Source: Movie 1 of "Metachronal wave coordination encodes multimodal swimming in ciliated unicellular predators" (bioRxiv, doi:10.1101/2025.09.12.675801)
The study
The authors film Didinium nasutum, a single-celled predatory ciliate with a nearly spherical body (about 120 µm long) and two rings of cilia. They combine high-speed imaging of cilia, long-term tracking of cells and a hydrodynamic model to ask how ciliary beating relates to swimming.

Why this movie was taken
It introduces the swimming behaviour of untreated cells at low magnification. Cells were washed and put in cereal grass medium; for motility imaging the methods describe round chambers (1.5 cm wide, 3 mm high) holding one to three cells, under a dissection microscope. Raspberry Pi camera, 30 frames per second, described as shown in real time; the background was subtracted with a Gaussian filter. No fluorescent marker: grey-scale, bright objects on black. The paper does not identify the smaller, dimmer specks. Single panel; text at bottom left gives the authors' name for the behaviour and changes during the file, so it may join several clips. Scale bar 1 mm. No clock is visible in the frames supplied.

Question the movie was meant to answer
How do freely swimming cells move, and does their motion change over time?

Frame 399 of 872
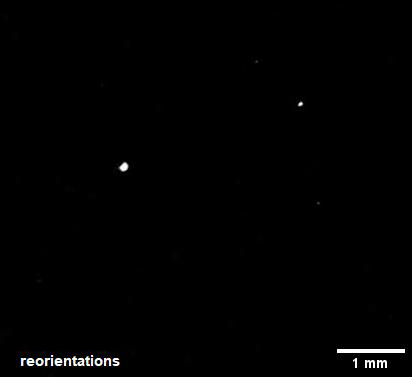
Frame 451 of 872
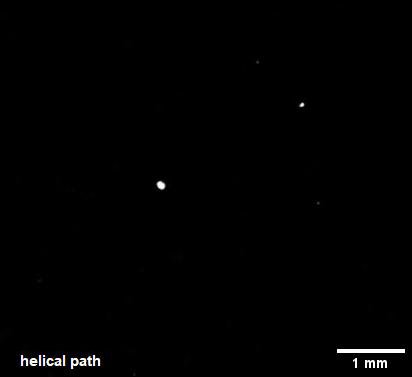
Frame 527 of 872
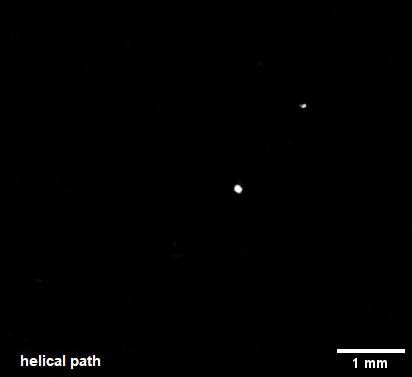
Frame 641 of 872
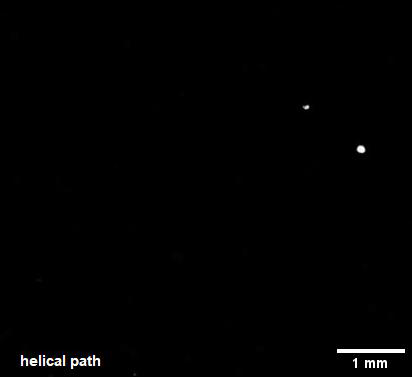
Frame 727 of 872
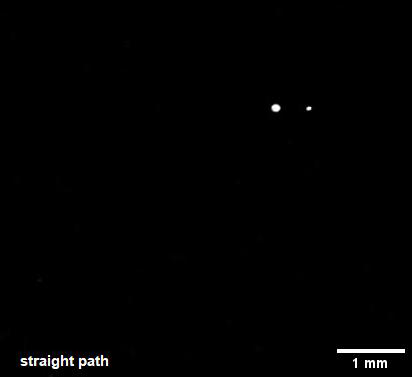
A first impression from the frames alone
One side-to-side rhythm persists while path width and net speed change strongly. Seen: tracking in the notes gives wide swings about every 0.8 s, slight sways every 0.7-0.8 s in the faster run after frame 527, and 0.75-0.8 s in the long final run. Over the same period, swing width falls from 0.12-0.2 mm to a few tens of micrometres, and net speed rises from about 0.45 to about 1.0 mm/s. The wide swings near frames 660-720 are an exception at about 1 s. Inference: roll rate may be held nearly constant while the angle between thrust and roll axis is adjusted. The 'helical' and 'straight' states would then be settings of one gait rather than two gaits. Roll itself is not resolved.

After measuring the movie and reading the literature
Hunter cell's sway rhythm is only roughly steady
One swimming Didinium swayed about every 0.8 s on both wavy and nearly straight stretches of its path, with wide waves tending to be slower than narrow ones, which speaks against a strictly fixed body spin in this one cell, although the spin itself could not be seen.

The tests that would settle this, roll measured directly and 3D tracks of many cells, cannot be run here: there is one cell, 8-10 pixels wide, in two dimensions.

A Didinium passes from a looping, wavy path to a fast, nearly straight run. The first reader proposed that one sway rhythm persists because roll is fixed and only the thrust angle changes.

I timed swings of heading without subtracting a mean path. Eleven non-overlapping cycles average 0.83 s with a CV of 16%, more regular than over 99% of random-turning tracks, while pitch and path width vary far more. Raising the peak threshold to 3 or 5 degrees skips small sways, and this regularity becomes borderline or absent (p=0.05 and 0.10). No clear sway is timed after frame 834.

The rhythm is not quite constant. Five wide cycles average 0.93 s and six narrow ones 0.74 s (p=0.015). Timing the minima instead gives the same direction but is weaker (0.96 vs 0.83 s, p=0.22). A spectrum, needing no peak choice, gives 0.84 and 1.02 s in two wide windows and 0.67 and 0.73 s in two narrow ones. Among clear sways alone the trend is not significant, so it rests partly on swings of a few degrees. The slow waves at 660-720 are not unique.

Fixed roll with an added sideways turn should make wide cycles 1.3-1.55 times faster; they are about 0.8 times as fast (interval 0.70-0.89 for maxima, 0.65-1.03 for minima). Synthetic helices through the same steps show that fixed roll would have been detected. Strictly fixed roll is therefore not supported, provided one sway is one helix turn. That proviso is uncertain: the narrow sway equals about 8.5 rad/s, above every spin in Fig. 2C (about 1-7 rad/s) and about twice the 3.7 rad/s I measured in Movie 3 for another straight swimmer. Whether roll really falls in wide waves is therefore an inference I put at 40%. Which cilia do it is untested.

The paper already treats straight and helical swimming as one continuum set by uneven ciliary force. It appears to draw this wavy path in Fig. 1D-ii, and its Fig. 3B fits give the slowest spin to the widest of three helices, though the other two are equal. It does not report sway period. The nearest paper opened, on Paramecium, has a tilted rotation axis with spin rising as tilt rises. What is left as new is small: sway timing across path widths in one Didinium.

Conclusion: an approximate rhythm in 1 of 1 cell; strictly fixed roll not supported; 'one adjustable gait' is essentially the authors' own model.

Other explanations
1. Strictly fixed roll with adjustable thrust angle (first reader): predicts faster wide cycles; wrong sign in both phase timings if sway equals helix turn. About 15%.
2. Fixed total turning rate, only its direction changing: fits the rough constancy; a flat period among clear sways (minima rho 0.07) favours it, the maxima comparison (p=0.015) counts against it. About 25%.
3. Narrow sway is not one roll: e.g. two sways per roll, or steering. The paper's forward roll is 4.5 +/- 1.7 rad/s, I measure about 3.7 in another cell, and 8.5 is about twice that. It would also remove the inferred fall in roll. Not excluded; about 30%.
4. Tracking or smoothing artefact: unlikely for wide waves (<5%); possible for sways of 2-4 deg, whose loss weakens both regularity and trend.
5. Out-of-plane tilt: likely at 575-635; simulated tilts to 0.6 rad did not change the sign.
Rivals overlap and do not sum to 1.

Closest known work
Nearest: PMC9946239 (opened by passages). Paramecium swims helically about an axis tilted 13 +/- 6.4 deg at 1.03 +/- 0.2 cycles/s, and its model varies tilt and spin together, spin rising with tilt. Same: axis tilt as a continuous control of path. Different: in this Didinium wide waves tend to be slower. Left as new: sway timing across path widths in one Didinium, at most.
PMC7617974 (opened): Chlamydomonas rotates at a constant 1-2 Hz and changes helix shape by force asymmetry; different organism.
PMC8531007 (opened): Tetrahymena helical pitch is robust to forward velocity; here pitch varies more than period.
PMC8187229 (opened): simulated multi-ciliated sphere linking helix angle, pitch and circling rate; no measured constancy.
Two Didinium searches found no helix-timing paper; they covered titles and abstracts of open papers only.

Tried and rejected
Spin rhythm during frames 1-145: position is dominated by slow drift (0.29-0.35 Hz), while shape (1.1-1.2 Hz) and brightness (0.67 Hz) disagree, so not used. Body axis, aspect and brightness as roll clocks: too coarse at 8-10 px. Roll proportional to speed: raw period vs speed rho -0.06 (p=0.78), weakened by foreshortening. Comparing periods within the slow half only (before frame 700), to separate width from speed: rho 0.52 (p=0.29, n=6) and 0.71 (p=0.07, n=7), not decisive. First Movie 3 roll attempt failed on a library argument; redone in a check. The overlapping-cycle bootstrap of a check was replaced by the separate maxima and minima of a check.

